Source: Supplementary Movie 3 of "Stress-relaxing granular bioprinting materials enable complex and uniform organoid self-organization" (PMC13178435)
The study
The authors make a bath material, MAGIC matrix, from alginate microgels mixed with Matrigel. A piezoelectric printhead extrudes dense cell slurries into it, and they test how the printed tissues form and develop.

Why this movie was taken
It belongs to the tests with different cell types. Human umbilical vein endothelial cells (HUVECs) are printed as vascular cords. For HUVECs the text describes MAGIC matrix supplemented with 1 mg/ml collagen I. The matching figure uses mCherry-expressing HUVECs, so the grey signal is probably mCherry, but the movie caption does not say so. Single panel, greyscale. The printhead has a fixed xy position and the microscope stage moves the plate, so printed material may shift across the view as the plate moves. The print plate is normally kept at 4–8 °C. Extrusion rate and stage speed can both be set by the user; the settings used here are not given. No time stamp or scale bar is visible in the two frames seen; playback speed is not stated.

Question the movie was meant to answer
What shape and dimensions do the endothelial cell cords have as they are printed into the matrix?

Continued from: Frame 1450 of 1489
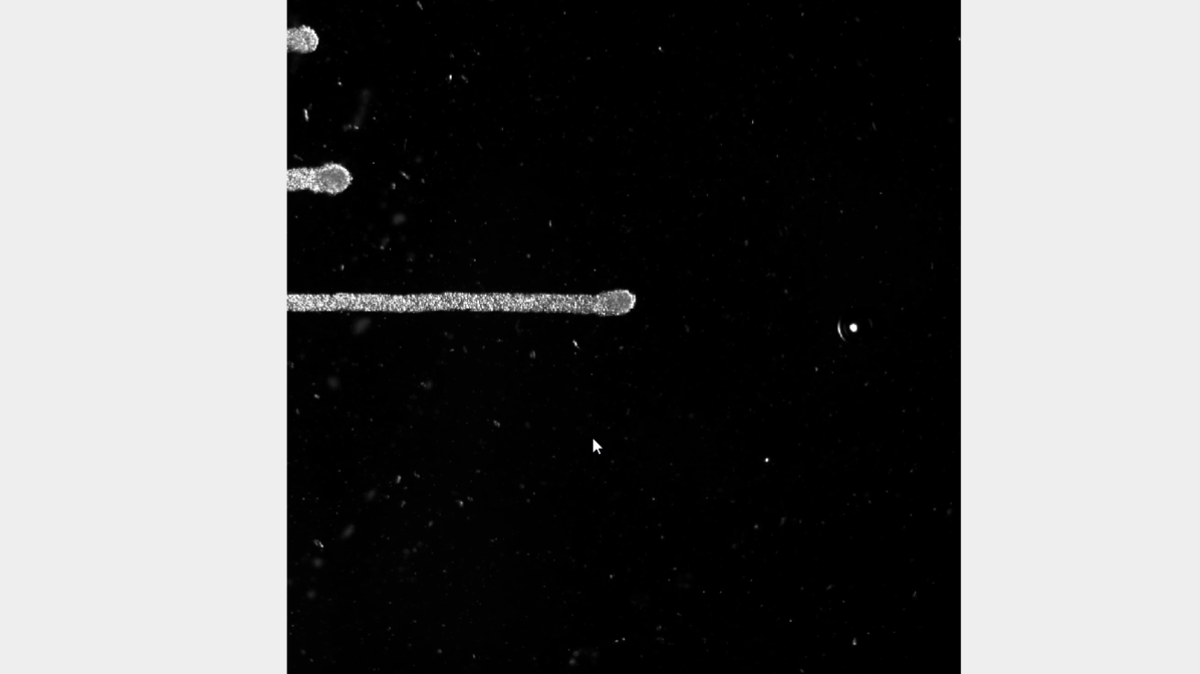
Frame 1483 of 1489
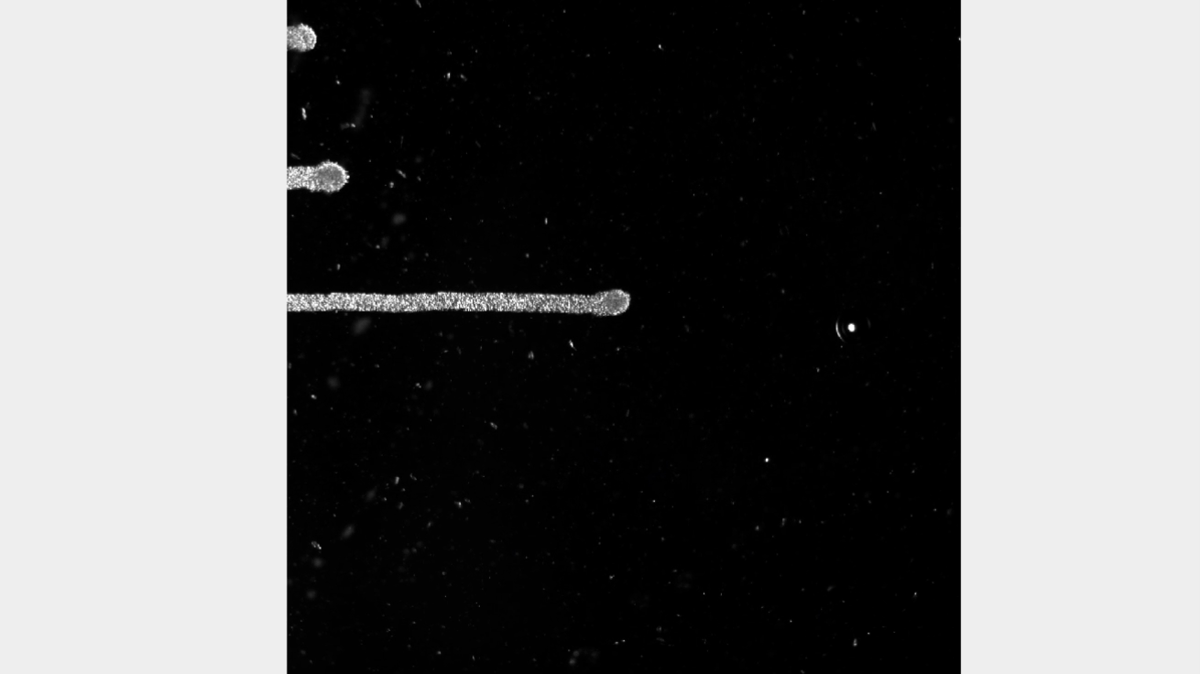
The matrix is slowly relaxing around the printed endothelial cords after the nozzle's withdrawal. The fourth cord's tip creeps back along its own line by about a third of a shaft width, a little faster at first. Nearby specks and a small step in the shaft move almost as far, so the whole column is being carried by the bath; endothelial contraction would shorten it instead.

The motion is strongest along the new track and several times weaker away from it, and several blurred clumps, probably at another depth, hardly move, which argues against simple plate motion. Specks on both sides of the track move away from it, as do the second and third bulbs, so the recoil seen at frame 1450 is continuing outward, with its largest component opposite to the nozzle's path. This looks like partial, delayed recovery of the earlier drag, probably as jammed microgels release stored strain.

Shaft width and bulb shape persist, without beading or new evidence of a lumen. Cord position is thus still settling, while cord form is already fixed.

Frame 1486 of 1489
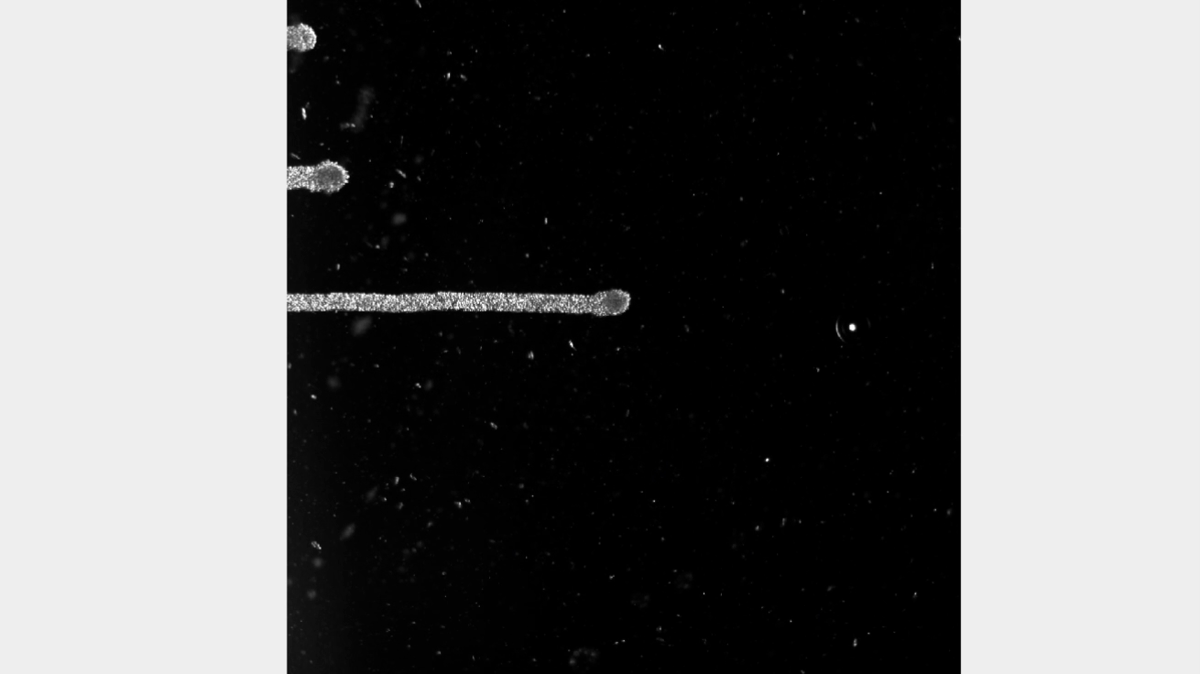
The endothelial cords are at rest, and no further matrix relaxation shows over these few frames: the fourth cord's tip, the small step in its shaft and the nearby specks stay where they were. Recoil has therefore finished or become too slow to detect here, leaving the packed HUVECs with the same width, bulb and straight course.

The visible change is again optical. A faint background glow starts from the side where the cords lie, and the centres of the third and fourth bulbs darken while their outlines stay fixed. The gaps between grains along the shaft also deepen slightly. The same pairing appeared at frame 487, so the bulbs probably darken because thick, densely packed cells scatter or block the changing light. A lumen would have to open in two bulbs at once, without either changing size, which is very unlikely. Lighting may therefore also have contributed to the dull centres I put down to focus at frame 1450.

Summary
HUVECs are delivered as a dense slurry and held as solid cords by MAGIC matrix, whose jammed microgels probably yield around the nozzle and then re-solidify. Two cords were present at frame 1. The third was laid from soon after frame 13 until the plate stopped near frame 331, starting as a loose patch and broadening gradually. Cells then kept oozing out under the still nozzle and built a bulb before the tip left by frame 433. Through frames 436–937 the plate paused and moved, yet the cells kept their form. The fourth cord was under way by frame 1126, levelled off by 1303 and gained its bulb in the same way by 1444. The matrix was drawn toward the nozzle at frame 13 and during the fourth print, carrying neighbouring cords passively, and it sprang outward after both withdrawals (frames 433–478 and 1444–1483); by 1486 no movement was visible. I saw no cell migration, cord contraction or lumen formation, which fits slow adhesion and actomyosin activity in the cold, though temperature is not shown. Signal brightness varied with focus, lighting and plate motion, so it is not a measure of mCherry or cell density.

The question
The movie answers shape clearly but dimensions only in relative terms. HUVECs form continuous, nearly straight, solid-looking columns with sharp edges, variable starts and rounded ends (frames 433, 613, 1126, 1486). The first three, seen end to end around frame 613, are about 23 to 26 times longer than wide; the fourth is close to fifty times. In the clearest views the first three are up to about 1.4 times the bore's width and the fourth about equal to it; with the nozzle in place all look slightly thinner. The second and third start about a quarter narrower and widen. Plate travel lasted a similar number of frames for the third and fourth, but ran about 1.5 times faster for the fourth, if playback is even. At unchanged flow, balance of flux (PMC12606205) predicts about four fifths of the third's width, close to what is seen, so the ratio of flow to stage speed probably sets cord width and length. Bulbs are about 1.1 to 1.7 times their shafts' width, most on the first cord. Without a scale bar, absolute sizes cannot be given; without depth views, cross-section is unknown. Later vascular development is not tested.

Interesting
1. Cords start loosely and end in bulbs, which grew from residual outflow after the plate stopped (frames 340–433, 1351–1444). Endothelial cells may therefore face different packing, contact and oxygen supply at each end. The shape difference is certain for the third and fourth cords; the consequences are a guess. Culture the cords and compare VE-cadherin, hypoxia, survival and sprouting at both ends.

2. Printing one cord drew its neighbour nearly half a cord width toward the new track, and the bath recoiled only partly afterwards (frames 1126, 1444–1483). Lasting matrix strain might align collagen and guide endothelial sprouts. I am confident of the displacement, but alignment is speculative. Track embedded beads at several cord spacings, image collagen by reflectance or second-harmonic microscopy, then map sprout direction.

3. Bulb centres darken when the nozzle is away and brighten when it is down (frames 478–487, 1303, 1450, 1486), probably because the printhead's height changes the lighting, with focus contributing. Thick, packed cells explain this better than lumens, with moderate confidence; a withdrawal dimple remains possible. Confocal stacks with nuclear, viability and podocalyxin staining, taken immediately and after warming, would distinguish them.

